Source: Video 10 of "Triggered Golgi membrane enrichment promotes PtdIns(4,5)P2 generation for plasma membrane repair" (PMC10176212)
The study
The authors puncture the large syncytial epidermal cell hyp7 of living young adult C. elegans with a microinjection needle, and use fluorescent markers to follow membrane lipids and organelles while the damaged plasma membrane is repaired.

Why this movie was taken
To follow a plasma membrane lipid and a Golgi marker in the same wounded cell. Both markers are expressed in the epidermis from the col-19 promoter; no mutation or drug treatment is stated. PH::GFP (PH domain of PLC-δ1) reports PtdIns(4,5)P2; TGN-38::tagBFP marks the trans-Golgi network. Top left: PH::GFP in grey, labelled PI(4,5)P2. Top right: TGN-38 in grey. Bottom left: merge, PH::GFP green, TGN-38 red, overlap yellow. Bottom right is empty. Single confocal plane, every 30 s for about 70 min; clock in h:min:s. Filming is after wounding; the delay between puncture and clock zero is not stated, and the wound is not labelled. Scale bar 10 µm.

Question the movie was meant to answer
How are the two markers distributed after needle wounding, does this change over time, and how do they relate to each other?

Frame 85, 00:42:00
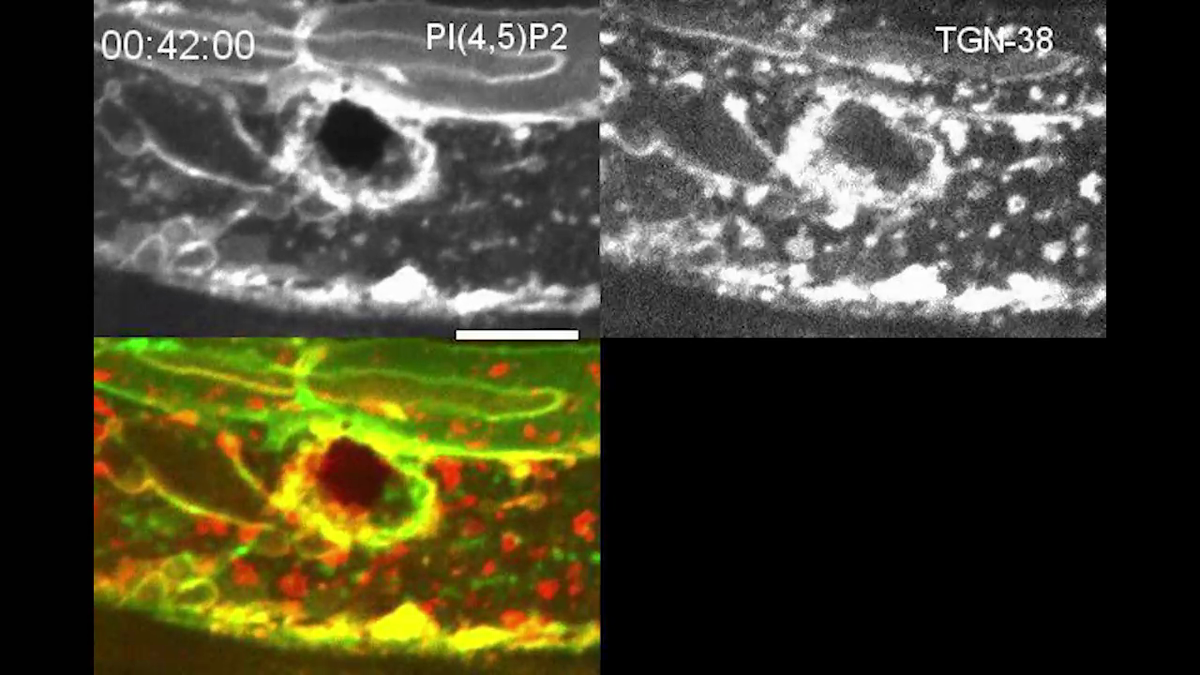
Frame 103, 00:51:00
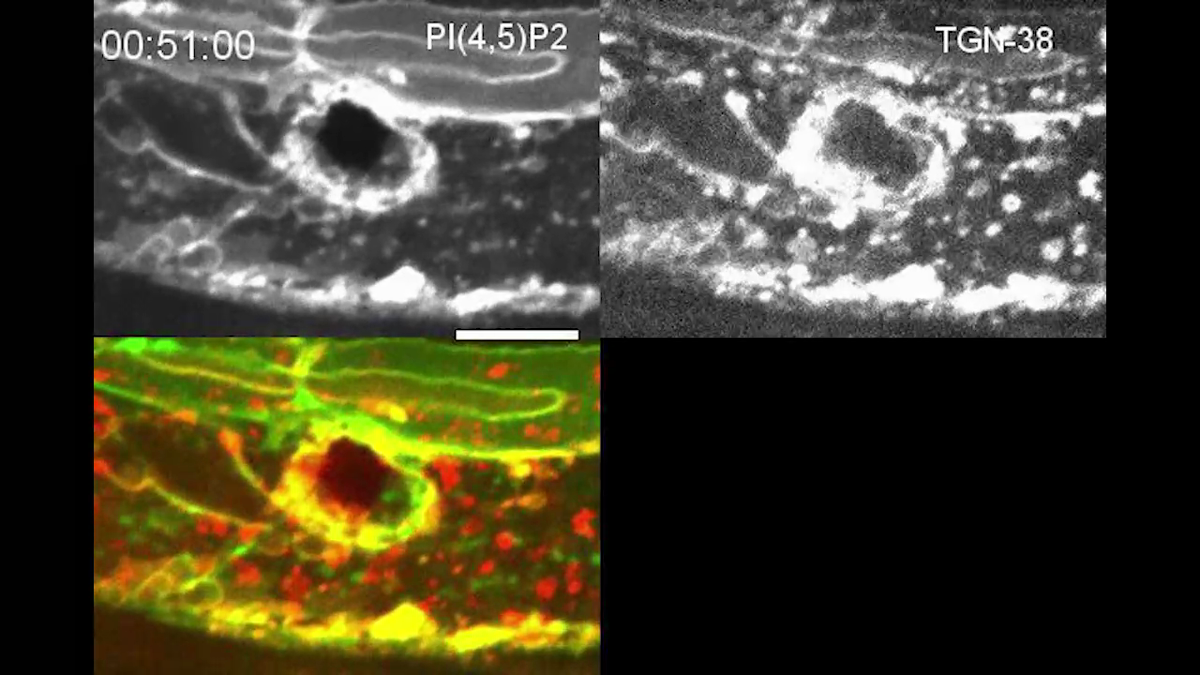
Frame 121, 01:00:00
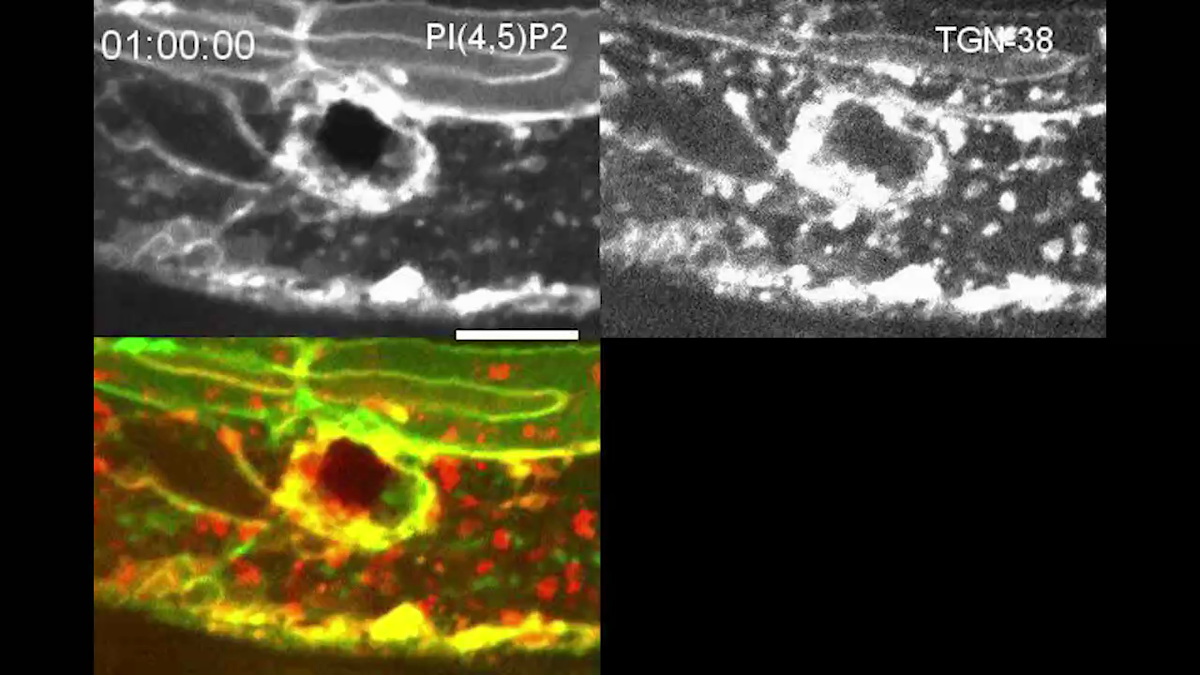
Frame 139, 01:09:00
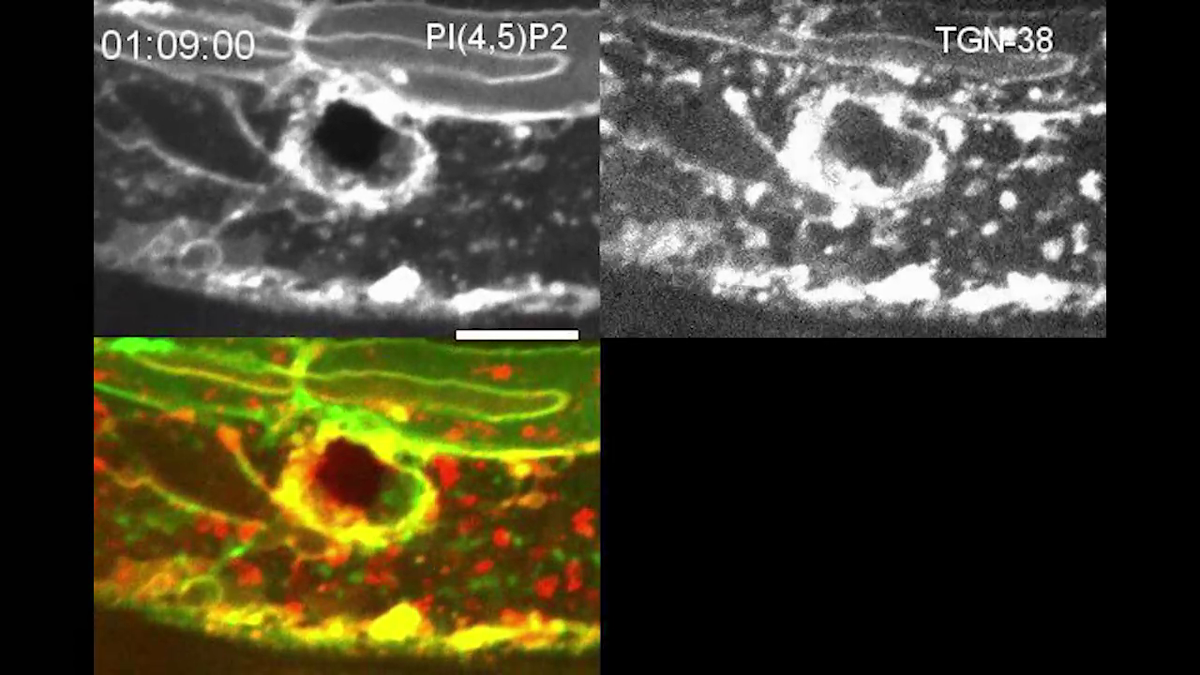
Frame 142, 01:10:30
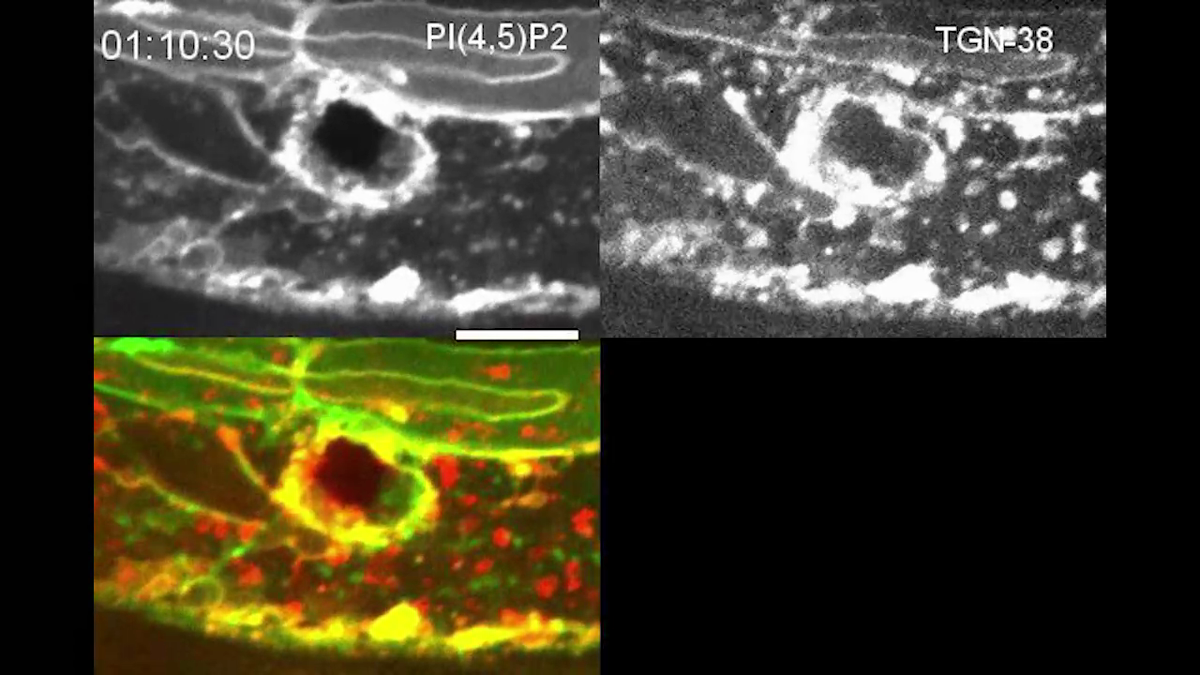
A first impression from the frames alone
Marker order reverses across the wound: a TGN-38-only fringe lies inside the PH::GFP rim on one flank, a PH::GFP-only band on the other. Seen: from about 36 min the merge shows TGN-38 extending inward of the bright PH::GFP collar on the near flank, as a fringe with little PH::GFP. On the far flank the inner band stays PH::GFP-rich and TGN-38-poor. Both persist to the end, although the fringe becomes more diffuse. The notes describe only the PH::GFP-leading side. Established: PtdIns(4,5)P2 is low on Golgi membrane and high on plasma membrane. Inference: the two flanks may be at different repair stages or use different routes. On one side Golgi-derived membrane may reach the edge before acquiring PtdIns(4,5)P2, or its PtdIns(4,5)P2 may have been hydrolysed. On the other side surface membrane may spread without it. A tilted wound cut by one plane, or channel misregistration, could mimic this.

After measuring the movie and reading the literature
Two membrane markers swap order across one wound
In one filmed needle wound of a worm's skin cell, the Golgi marker ends about 0.7 µm closer to the hole than the surface-lipid marker on one side, while a faint lipid-marker band lies innermost on part of the opposite side; why is untested.

What could not be tested comes first: there is no z-stack, no untagged blue control, and no second movie with this marker pair. The result is one wound in one movie.

When the worm's epidermal membrane is punctured, the source paper proposes that Golgi membrane brings PtdIns4P, which is turned into PtdIns(4,5)P2 at the wound. The finding asks whether the two markers keep the same order around the wound. In this section they do not. Late in the movie TGN-38 lies 8-10 px (0.65-0.8 µm) inside PH::GFP in 3 of 8 sectors (low, low-left, left). PH::GFP lies 6 px inside in 1 of 8 (right). Upper-left is unstable and the rest nearly coincide. Channel offset elsewhere is a few px, and the clear sectors survive correction, several thresholds and equal clipping, and the zones survive artificial shifts. The fringe contains some PH::GFP, and the far band is a dim shelf.

The near flank also changes order in time: before about 25 min PH::GFP was inside there too. The crossing follows an image jump at frames 52-53 and a smaller one at 55-56, so it cannot simply be read as biology. Afterwards the TGN edge moves further in until about frame 75-80 while the PH edge stays nearly flat. The fringe intensities agree, but their mask was chosen from the late pattern, and TGN display also rises in cytoplasm and hole.

Most likely, about half, this is one plane through a tilted or uneven wound, with Golgi material piled at one side. A true PtdIns(4,5)P2-poor Golgi lip is less likely. Against it, PtdIns4P and PtdIns(4,5)P2 edges nearly coincide in Video 6, and the two other printed wounds with this pair do not show the fringe. Video 7 is weakly similar but confounded. Blue scar autofluorescence, known in this tissue, and an axial colour offset remain open.

Fig. 5C at 1 h seems to show this very wound with the magenta inner edge visible but uncommented. Fig. 5A shows TGN-38 inside a P4M rim in another animal, by eye. The nearest opened work is the source paper itself; what is left as new is the measured flank-dependent order in this wound. Its cause is untested.

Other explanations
(a) Local biology (18%): Golgi membrane reaches the near edge without full PtdIns(4,5)P2, through limited conversion or hydrolysis. Tests needed and not possible here: z-stack, lipid-independent membrane marker, more wounds. For: the near-flank PH edge does not move in to meet TGN from about frame 80 to the end, so conversion does not catch up in the filmed 30 min; the paper has PtdIns4P before PtdIns(4,5)P2, and TGN-38 accumulation survives GSK-A1 while P4M falls. Against: V6 shows no PtdIns4P-led fringe; the two other wounds printed with this marker pair (Fig. 5C 3 h, Fig. S3C 2 h) do not show it by eye. The fall of fringe PH (86 to 75) resembles cytoplasmic PH (68 to 56) and so bleaching, not evidence of hydrolysis.
(b) Non-TGN blue signal such as wound-scar autofluorescence or 405 nm scatter (15%). Untested: no untagged wounded blue control found. For: autofluorescent scars are known here (PMC7043892), and hole TGN signal rises too. Against: the known scar forms at once; the fringe grows at about 25-45 min and joins the TGN collar.
(c) Axial chromatic offset on a sloping wall (10%). Untested. Against: top offset is 0 and the near-flank sign was opposite before frame 53.
(d) Lateral misregistration or saturation as whole cause (2%): rejected by checks. 
(e) Bleed-through: not sufficient, each channel has a zone weak in the other.

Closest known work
Nearest: PMC10176212 (opened, source). Same: both markers accumulate at the wound, PtdIns4P before PtdIns(4,5)P2, overlap incomplete at 1 h, and the fringe is visible in Fig. 5C. Left as new: only the measured, flank-dependent order and its time course in this one wound.
PMC7043892 (opened in part). Same epidermis and PH-PLCdelta1; PIP2 signal lost then reorganised, vesicles 2 µm deeper, autofluorescent scar. Differs: laser wounds, short times, no Golgi marker, no flank comparison in passages read. Supports the depth and autofluorescence rivals.
PMC13762749 (opened in part). ESCRT-III at wounds largely distinct from Golgi and endosomal vesicle populations; no PH/TGN-38 order in passages read.
PMC7855202 and PMC8476025: abstract openings only.

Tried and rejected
Lateral misregistration: cross-correlation, shift correction, ±6 px translation, rejected. Saturation: matched clipping, four thresholds, rejected as main cause. Simple delayed conversion: not supported, PH edge does not catch up. General PtdIns4P-inside pattern: absent in V6 (P4M minus PH -1 to +4 px over all windows), equivocal in V7 (top -15, right +16 of about 33 px/µm at the end, top already -6 at the start, saturated blebs). Lens-line check was noisy (single points off by up to 10 px; medians about 1 px). Fringe intensity trace is partly circular because of how its mask was chosen. Not excluded: tilt, depth, axial offset, autofluorescence.

